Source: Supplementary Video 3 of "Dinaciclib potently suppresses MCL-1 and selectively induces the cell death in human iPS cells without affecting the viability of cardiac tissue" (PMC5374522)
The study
The authors test dinaciclib as a way to remove leftover undifferentiated human iPS cells from bioengineered cardiac tissue, and check what the drug does to the iPS-derived cardiac cells, in culture and after transplantation.

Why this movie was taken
It is the vehicle control of a transplantation test; a companion movie shows the 50 nM dinaciclib graft. Non-purified human iPS-derived cardiac cells (including cardiomyocytes and fibroblasts) were treated with DMSO for 24 hrs, detached as a cell sheet by lowering the temperature, and placed onto the subcutaneous tissue of a male athymic nude rat. Seven weeks later the rat was anaesthetised with isoflurane and the exposed site filmed through a surgical microscope. Single panel, ordinary colour view, no fluorescent marker. No clock, frame interval or scale bar is given, and nothing in the frames labels the graft's edges. The movie was identified from its caption and file order.

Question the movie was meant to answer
Seven weeks after transplantation, does the control graft show any movement of its own, and if so, where and in what pattern?

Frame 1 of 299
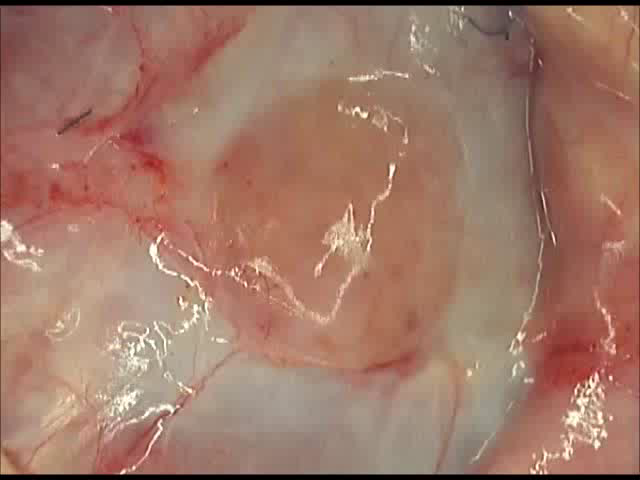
A sheet of human iPS-derived cardiac cells has spent seven weeks in the subcutaneous tissue of a nude rat, whose lack of T cells lets human cells persist. Lowering the temperature released the sheet with its junctions and matrix largely intact. In such sheets, immature cardiomyocytes typically fire spontaneously: membrane currents and calcium cycling trigger contraction, gap junctions spread it, and fibroblasts supply matrix that transmits force. Far from the rat's heart, a surviving graft would have to pace itself. DMSO should have spared both cardiomyocytes and any leftover undifferentiated cells, so this control sets the baseline for graft function after dinaciclib.

The site looks healed and perfused. A rounded, tan-pink tissue patch, probably the graft, lies within pale, translucent connective tissue; fine red vessels run along its lower margin and a redder, vascular strand meets its flank, consistent with host blood supply. Dark threads nearby are probably sutures marking the site. The patch could instead be host muscle seen through thin fascia, and colour cannot identify cardiomyocytes.

One still cannot show beating. A graft beat should be local, repeated shortening that pulls on neighbouring tissue, whereas the rat's breathing should shift the whole field and its arterial pulse should follow vessels.

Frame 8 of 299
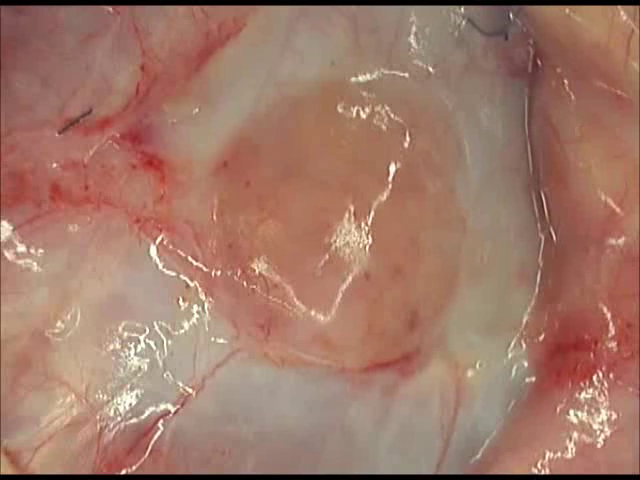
The patch is relaxing from a deformation that was already under way when the movie opened, probably the end of a graft beat. Over about five frames the central wet-surface glint loses its narrow, tailed form and broadens. The red spots near the vascular strand and the dark spots on the opposite side also move apart, by roughly 1% of the distance between them. Both sides moving outward is what cardiomyocytes would produce as they pump calcium back into stores and release tension.

The host is moving as well. Reddened tissue beyond the pale band, and the suture near it, settle back from a displaced position over the same frames, as they would at the end of a breath. Because the two coincide, this stretch alone cannot say whether the graft or the rat moved the patch, and compression in the opening frames limits the measurement.

The upper part of the patch begins to deform again after about frame 6, while the centre is still relaxed. A passive tilt of the whole site should not separate regions in this way, so parts of the sheet may be contracting out of step.

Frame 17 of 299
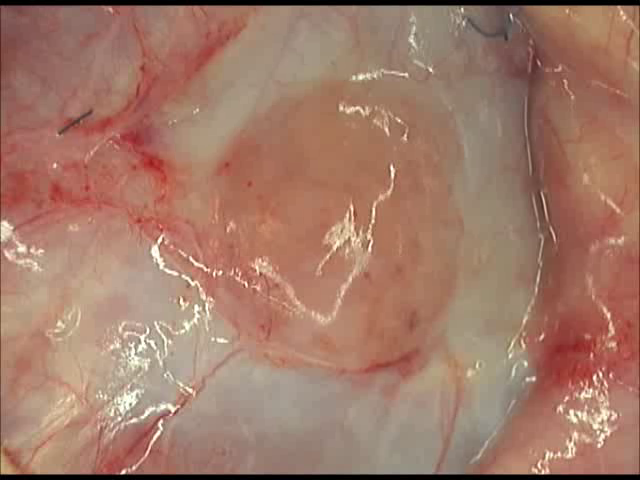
The graft most likely contracts here. The upper part of the patch leads, and within the next two or three frames the central glint narrows and draws out a tail, the upper glint breaks up and the surface along the strand-side flank changes. The centre goes from relaxed to nearly full deformation in about four frames, then holds to the end. That abrupt start fits cardiomyocytes releasing calcium and passing excitation through gap junctions.

There is real shortening as well as surface tilt. The red spots near the strand and the dark spots on the opposite side move toward each other, closing the distance between them by 1–2%. Force shared with fibroblast matrix and host connective tissue would probably keep the movement this small.

Reddened tissue beyond the pale band stays at rest throughout, so this contraction does not coincide with a displacement of the whole site. A breath is therefore a poor explanation. Glints where the strand meets the patch do change with it, as if that tissue were pulled along. One contraction is not yet a rhythm.

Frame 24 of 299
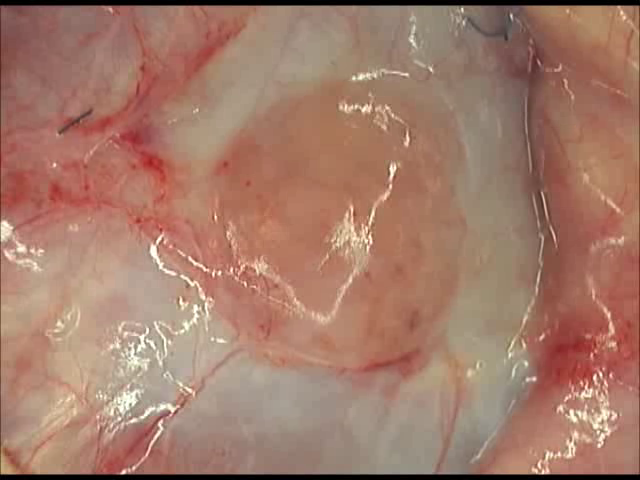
The graft relaxes from the contraction it has just made. Along the flank nearest the vascular strand a wet-surface glint lengthens into a streak, while the central glint spreads and loses its tail and the upper one extends toward the patch's side. The small red spots near that flank and the dark spots on the opposite side move outward, away from each other, so the patch lengthens rather than slides. Recovery takes longer than the onset did, as expected when coupled cardiomyocytes release calcium together and then pump it back into stores more slowly.

The sutures and the reddened tissue beyond the pale band stay almost still, so the rat is not moving the site during this lengthening. Tissue where the strand meets the patch recovers along with it, which fits a passive link to the graft. With an inward pull followed by recoil, contraction within the patch is now the better explanation. Its repetition after a rest would show pacing.

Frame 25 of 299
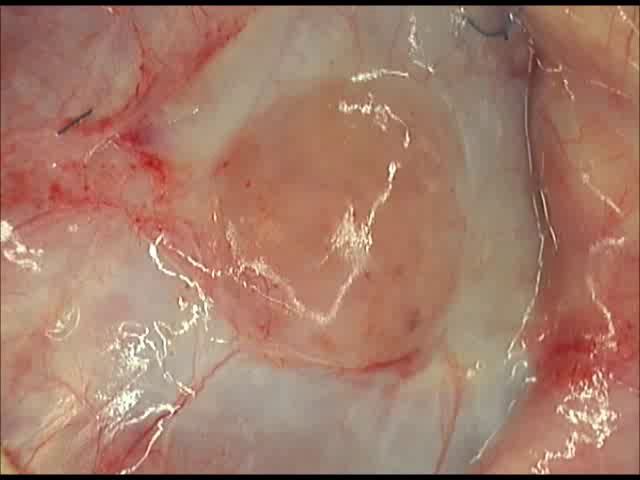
The patch holds the shape it had just reached, with no new contraction or recoil in this single-frame step. The glints over its centre and upper part, the streak along its flank and the small red spots nearby all keep their places, as do the vascular strand and suture beyond it. The crisper vessels and shifted tissue tone across the whole field are a compression refresh, not a change in blood filling.

If cardiomyocytes drove the preceding contraction and recoil, they are now probably in the quiet phase between beats, with calcium back in stores and tension low. One frame is too short to catch much of a beat. One contraction and recoil points to the graft, but self-pacing needs the pull to recur.

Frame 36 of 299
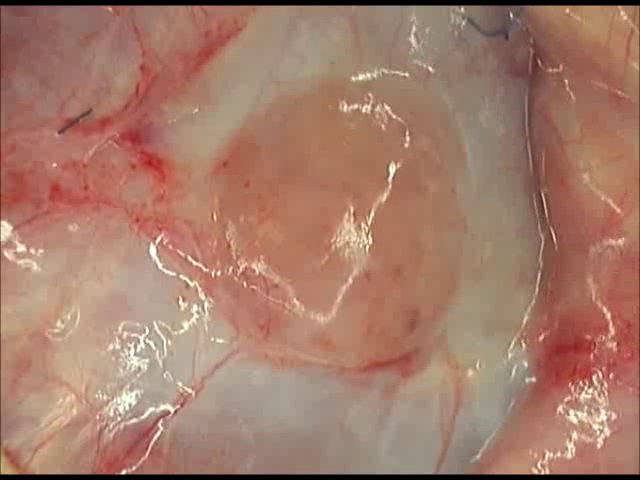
The patch rests while the host breathes around it. Over these eleven frames the patch neither shortens nor recoils by any clear amount: its surface glints, the small red spots near the vascular flank and the dark spots on the opposite side keep their spacing. The cardiomyocytes are probably between beats, with calcium held in stores until pacemaker currents bring them back to threshold.

The tissue beyond the pale band, however, makes one clear excursion and return, peaking about halfway through. Its reddened area shifts, its glints brighten, a thin glint along the band lengthens, and the nearby suture moves by a smaller amount. A smooth movement of this width that includes the sutures is most likely a breath. It leaves the central glint almost unchanged, so a breath alone does not produce the deformation seen in the earlier contraction.

The rat's pulse also shows, as a fast flicker in a glint beside the vessel leaving the patch's lower, strand-side margin. It recurs about every five or six frames and is not visible on the patch.

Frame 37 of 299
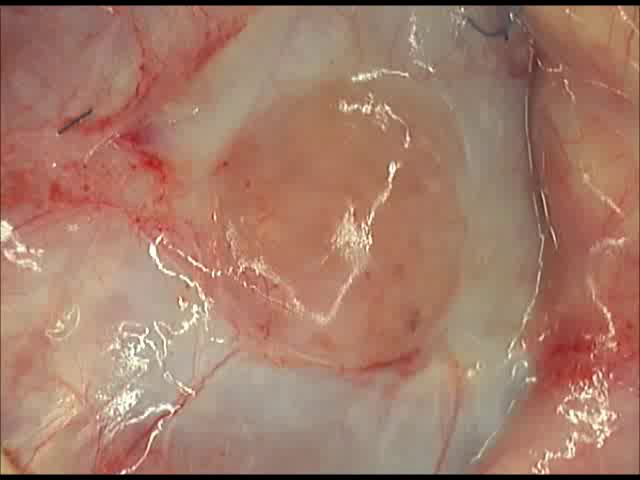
The graft site stays at rest, with no contraction, recoil or widening in this single-frame step. The patch's dark spots, its vessel-lined lower margin and the wet glints over its surface all keep their places. So do the glints along the pale connective-tissue band and the reddened host tissue beyond it. The slight change in tone and sharpness across the whole field is another compression refresh, so it says nothing about blood filling or muscle tension.

The cardiomyocytes are probably still between beats, with tension low. One more still frame extends that pause only slightly. The next contraction of the patch, and whether it comes with a breath or without one, is what would test self-pacing.

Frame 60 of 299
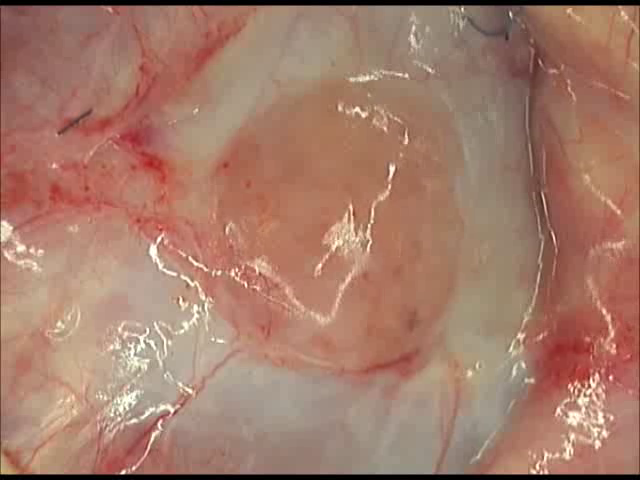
The graft contracts again after a rest of about 25 frames. The patch keeps its relaxed shape through more than half of the interval, then deforms within about five frames. The side toward the pale band and the centre start first, with the upper part and the strand-side flank following by one to three frames. The central glint narrows and draws out its tail, the upper one breaks up and the flank streak shortens. The red spots near the strand and the dark spots opposite pull toward each other by 1–2% of the distance between them, so this is shortening and not only surface tilt.

Rest followed by sudden onset fits spontaneous depolarisation reaching threshold and spreading through coupled cardiomyocytes.

A breath overlaps this beat. Tissue beyond the pale band and the nearby suture begin to move about three frames after the patch does and are near their peak at the end, about 30 frames after the last breath. Their movement matches that earlier breath, which came while the patch rested, so it is probably breathing rather than tissue pulled by the graft. The patch starts first and is already past its peak, so this breath did not trigger it.

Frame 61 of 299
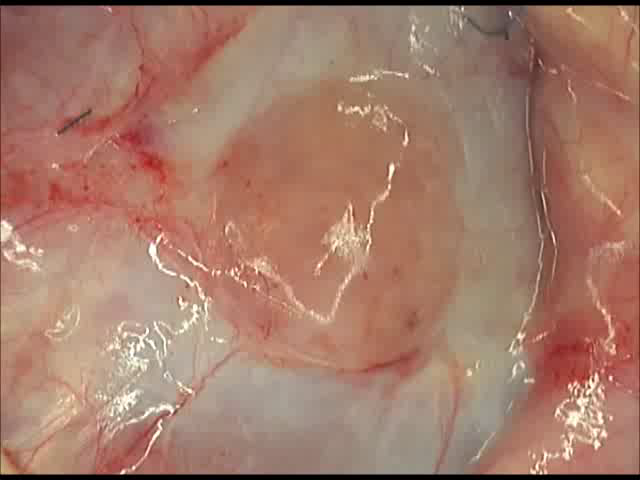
The patch is beginning to relax, though a single-frame step shows only a little of it. The central wet-surface glint is broader and its tail slightly weaker than at the peak of the contraction, and the upper glint has started to rejoin. The flank streak is still short. The small red spots near the strand look different mainly because a compression refresh altered tone and sharpness across the whole field, so this is not a change in blood filling.

The cardiomyocytes are probably pumping calcium back into stores while some tension remains, which takes longer than one video frame. The tissue beyond the pale band stays at its furthest position, near the peak of a breath. The patch recovers while that tissue is still displaced, so the two movements are not in step.

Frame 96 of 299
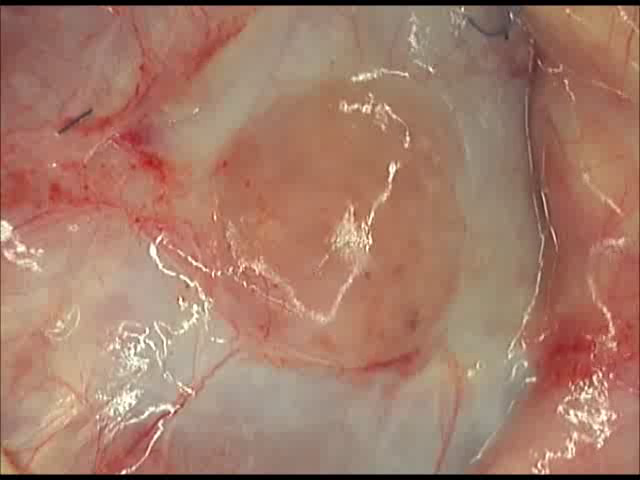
The graft relaxes, contracts again soon afterwards and relaxes once more, so contraction of its own is now the best explanation. The second contraction is not simultaneous: the upper part deforms first, while the central glint is still compact. The side toward the pale band follows about five frames later, then the centre and strand-side flank, seven or eight frames after the upper part. Excitation probably starts in one region and spreads slowly, or neighbouring regions pace themselves and are only loosely coupled. Fibroblasts between cardiomyocytes slow conduction in culture (PMC3123623).

The red and dark spots draw together by 1–2% and then separate. Onset at the centre takes about five frames and recovery about nine, as expected if calcium is released quickly and cleared more slowly.

Breathing separates cleanly from this beat. Tissue beyond the pale band is at rest while the patch contracts. It makes its next excursion near frame 91, when the patch is nearly relaxed and stays so. Glints where the strand joins the patch move with the contraction, so the graft probably pulls on that side.

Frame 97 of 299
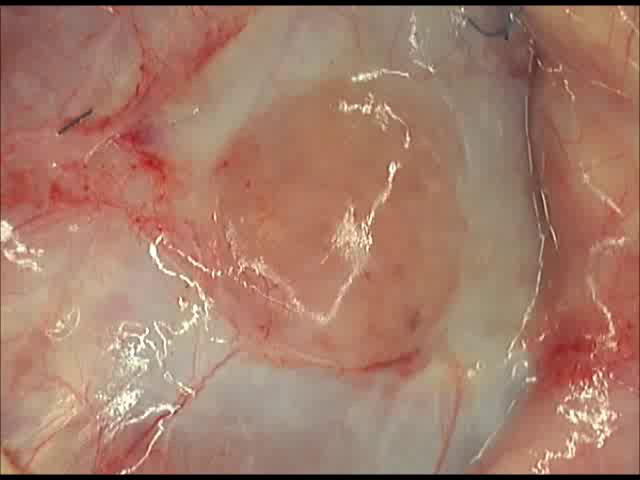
The graft stays in its relaxed form, with no new contraction in this single-frame step. The central wet glint remains compact, the streak along the flank near the vascular strand remains long, and the dark spots, lower-margin vessels and sutures keep their places. Tissue beyond the pale connective-tissue band has almost finished settling after the breath. The slight shift in tone and sharpness across the whole field is a compression refresh, not a change in perfusion.

The cardiomyocytes have probably cleared most of their calcium and are drifting back toward threshold. One quiet frame adds little. The useful evidence will be when the next contraction comes, whether it too has a close follower, and which part of the patch moves first.

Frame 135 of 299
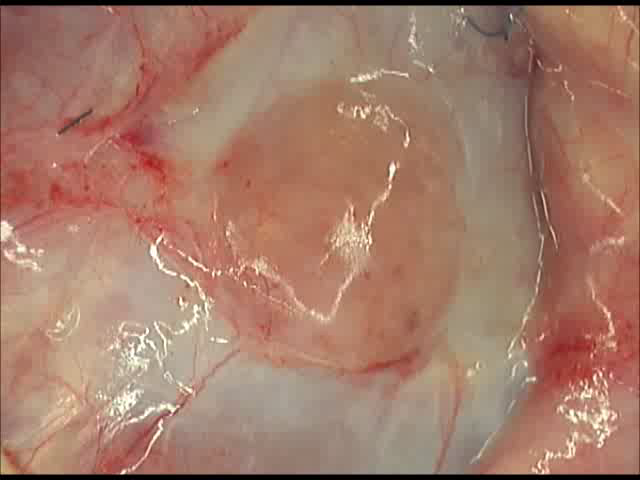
The graft contracts again after staying relaxed for about 30 frames, counting the rest that began before this interval. The patch keeps its relaxed shape until about frame 120. The side toward the pale band and the centre then deform, with the flank and upper part one or two frames behind; the central glint draws out its tail, the upper one breaks up and the flank streak shortens. The red and dark spots pull toward each other by 1–2%. Onset takes about five frames and the centre needs about seven to recover, fitting joint calcium release and slower clearance.

By the end the centre has nearly recovered, but the upper part has stopped relaxing and is beginning to deform again. It may be starting another contraction ahead of the rest, as it did in the earlier close pair.

A breath peaks in the tissue beyond the pale band just as the patch starts to contract, so the two overlap here. The patch reaches its full deformation as that tissue is settling back, and the earlier breaths reached their peaks without such a deformation starting. Tissue where the strand joins the patch moves with the contraction.

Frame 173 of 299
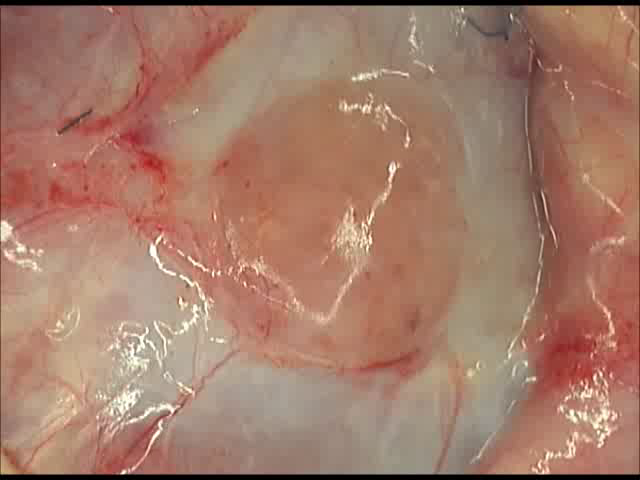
The graft makes the second contraction of a close pair, then relaxes into a long rest. The upper part deforms first, peaking near frame 140 while the central glint is still compact. The side toward the pale band follows about five frames after the upper part, then the centre and strand-side flank at seven or eight, and finally the lower part. This is the same order and nearly the same delay as in the second beat of the earlier pair. A repeatable delay fits excitation starting near the upper part and spreading slowly through weakly coupled tissue, rather than the whole patch tilting at once.

The red and dark spots draw together by 1–2% at the peak and separate afterwards. The centre takes about five frames to deform and eight to recover, so relaxation is again the slower phase, and centre and flank recover together.

A breath begins just after the centre starts to contract and peaks near frame 151, when the centre is already relaxing. From about frame 157 both patch and host are nearly still; only the pulse flicker beside the strand-side vessel continues.

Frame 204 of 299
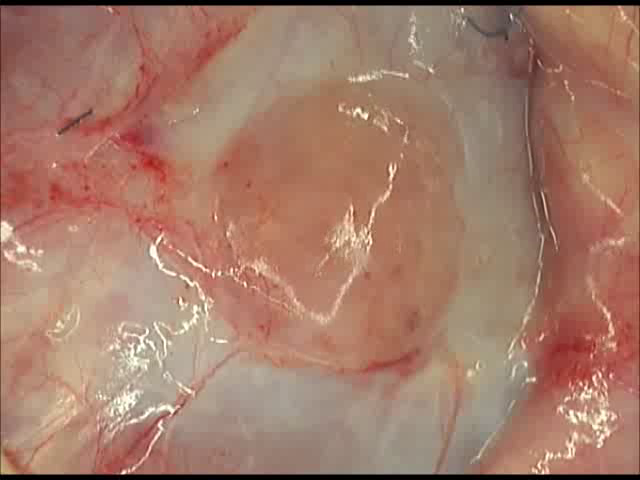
The graft contracts twice in quick succession, the second time before it has fully relaxed. The central glint grows its tail to a peak near frame 182, partly recovers, and peaks again about 14 frames later. Between them the red and dark spots do not return to their resting spacing, so some tension probably remains when the next depolarisation arrives.

The order has reversed. In both contractions the lower part and centre deform first, with the flank and the side toward the pale band close behind. The upper part follows four to seven frames after the centre and is still deformed when the centre is recovering at the end. In the two previous close pairs the upper part led the second beat. A leading region that changes from pair to pair suggests more than one pacemaker site, or a spread that can travel either way, so the sheet beats asynchronously.

The spots draw together by 1–2% each time. A breath overlaps the first contraction, peaking near frame 181. The second comes while tissue beyond the pale band is at rest, so breathing cannot account for it.

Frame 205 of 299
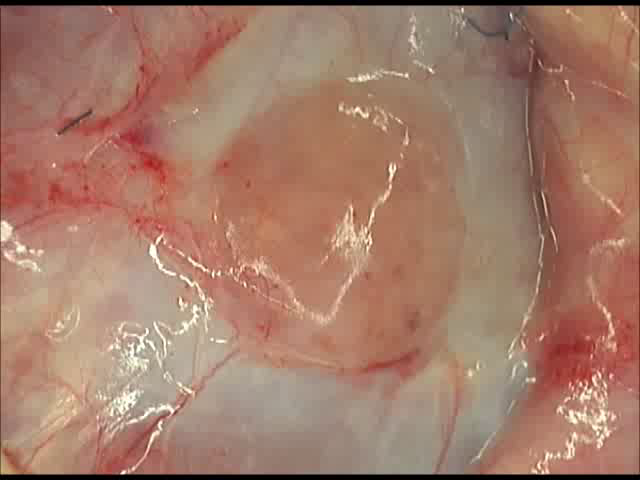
The graft goes on relaxing from the second contraction of the pair, slightly and unevenly, in this single-frame step. The central wet glint has almost regained its compact form and the flank is recovering. The upper part, which contracted last, is only starting to let go. The lower-margin vessels and sutures stay put, and the tissue beyond the pale band is only just beginning to move, probably with a new breath. The shift in tone and sharpness is another compression refresh, not a change in perfusion.

The cardiomyocytes are probably still pumping calcium back into stores, with the upper region some frames behind the rest. If the flank streak now regains its long form, the deformation left between the two contractions was residual tension from incomplete relaxation.

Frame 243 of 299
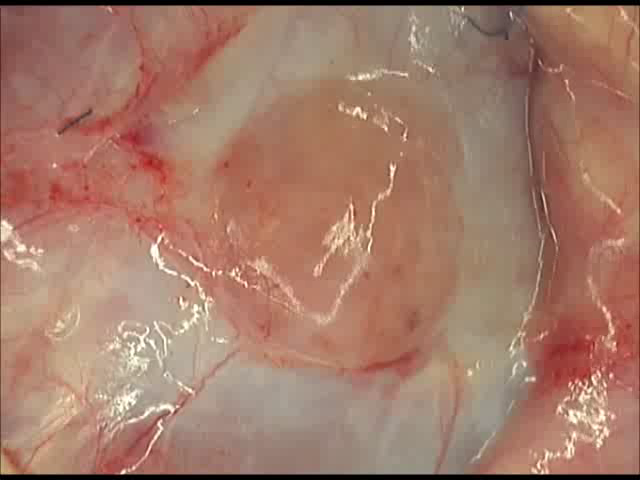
The graft finishes relaxing, rests for about 25 frames and then contracts. By about frame 210 the central wet glint is compact, the flank streak is long again and the red and dark spots are back at their resting spacing. The deformation left between the two close contractions was therefore probably residual tension, not a lasting change in the surface.

During this rest the rat takes a breath that peaks near frame 210. Tissue beyond the pale band makes its full excursion while the spots keep their spacing and the patch goes on settling. As before, a breath by itself does not deform the patch.

The new onset is abrupt, from about frame 237. The centre and the side toward the pale band move first, then the upper part and the flank about two frames later; the central glint draws out its tail, the upper one breaks up and the streak shortens. The spots draw together by 1–2%. That fits coupled cardiomyocytes depolarising once pacemaker currents reach threshold. The next breath peaks near frame 241 and explains the shift beyond the pale band. Recovery has not begun.

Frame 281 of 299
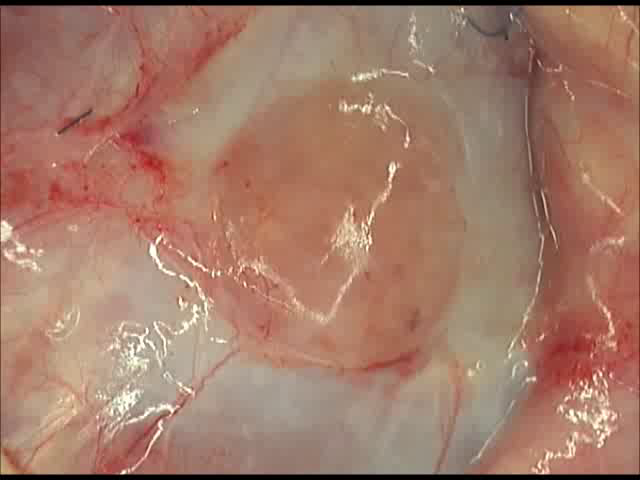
The graft relaxes, makes the second contraction of a pair and relaxes into another rest. The upper part again goes first, from about frame 252, while the central glint is still compact. The side toward the pale band follows nearly six frames later, the centre and flank at eight and the lower part last, at nine or ten. This is the order seen in the first two close pairs, so the reversed order in the third pair was the exception. Slow spread from a leading region near the upper part is the likelier pattern, with a second site able to lead at times.

The central peaks lie about 22 frames apart. The red and dark spots draw together by 1–2% at each, then separate, so the small inward movement is repeated shortening. The centre takes about five frames to deform and eight to recover, fitting fast calcium release and slower reuptake.

A breath peaks near frame 270, after the central peak, and moves the tissue beyond the pale band while the patch is already relaxing. The patch is at rest from about frame 275 to the end.

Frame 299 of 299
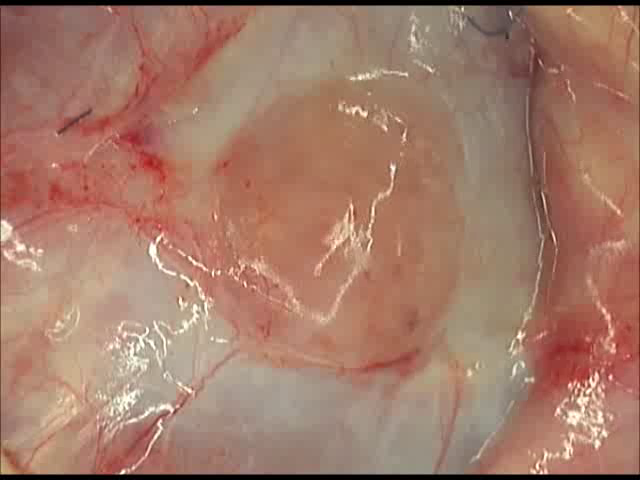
The graft rests for about 12 frames and then contracts once more, and the movie ends before it relaxes. The side toward the pale band and the centre deform first, from about frame 293, with the upper part and flank about two frames later. The central glint draws out its tail, the upper one breaks up and a small glint appears toward the pale band. Abrupt onset again fits coupled cardiomyocytes reaching threshold and releasing calcium together.

A breath occupies the same frames. Tissue beyond the pale band moves about as much as in earlier breaths, including those that came while the patch rested, so this is the rat breathing rather than tissue pulled by the graft. Glints at the strand's end, where it joins the patch, change along with the contraction and are the better sign of a mechanical link.

This contraction peaks about 34 frames after the last one and would open another pair if the pattern held. Overall, the control graft most likely beats on its own, in close pairs separated by longer rests, with its regions out of step. Without electrical or calcium recording its cardiomyocyte origin remains inferred.

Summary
Cardiomyocytes in an iPS-derived sheet can pace themselves: membrane currents reach threshold, calcium release drives shortening, gap junctions spread it, and calcium reuptake allows relaxation. Here the tan-pink patch is probably the graft, lying in host connective tissue with vessels along its lower margin.

With no clock, times are frame numbers. Three rhythms can be separated. The patch is relaxing at frame 1 and then contracts with central peaks near frames 14, 58, 78, 127, 147, 182, 196, 243 and 265, with one unfinished at 299. These fall into close pairs, 14–22 frames apart, separated by longer rests; pairs recur about every 60 frames. At the centre each contraction develops in four or five frames and recovers in six to eleven. The rat's breathing moves the tissue beyond the pale band and the nearby suture steadily about every 30 frames. Its pulse flickers in a glint beside the strand-side vessel every 5.6 frames. If the movie runs near 30 frames per second, that means about 60 breaths and 320 heartbeats a minute. Both are plausible for a rat under isoflurane (PMC11979124, PMC13314521), and the graft would average about 60 beats a minute.

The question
Yes: the control patch moves on its own, and it does so asynchronously. It contracts near frames 14, 78 and 196 while the breathing tissue is at rest, and breaths near 31, 91 and 210 produce no contraction. The red and dark spots draw together by 1–2% at each beat, so there is small but repeated shortening as well as surface tilt. The first beat of a pair usually starts at the centre and the side toward the pale band. In the second beat of three pairs (near 78, 147 and 265) the upper part leads the centre by seven or eight frames; in the pair near 182 and 196 it follows by four to seven. Frames 61–96 show contraction, regional delay and a separate breath best.

Similar human cardiac sheets wrapped around a nude rat's vena cava beat spontaneously at 54–58 pulses a minute, independently of the host (PMC5371992). In the companion movie the dinaciclib-treated graft also moves, about every 27 frames, apart from breaths about every 44. One site per treatment cannot compare their strength. Cell origin is still inferred, without calcium recording or histology.

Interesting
1. Regions of the patch lead and lag, and the order can reverse. This could reflect competing pacemaker sites or slow spread through tissue in which fibroblasts weaken coupling; fibroblasts slow conduction between cardiomyocytes in culture (PMC3123623). I am fairly confident of the delays, but not of the cause. Voltage or calcium mapping of the exposed graft, with connexin 43 and fibroblast staining, would test it.

2. Pairs recur at about twice the breathing period, and the first beat of each pair falls close to every second breath. This may be chance, or stretch from breathing may help cells reach threshold. The contraction near frame 58 starts before its breath, and second beats can come without one, so breathing is not a simple trigger. Confidence is low. Changing the ventilation rate, or a brief pause in breathing, would test it.

3. Glints where the strand meets the patch move with graft beats, whereas tissue beyond the pale band moves with breaths. The graft is probably tethered more firmly on the vascular side. Confidence is moderate. Tracking surface displacement during electrical pacing of the graft, then sectioning for collagen and human troponin, would test it.

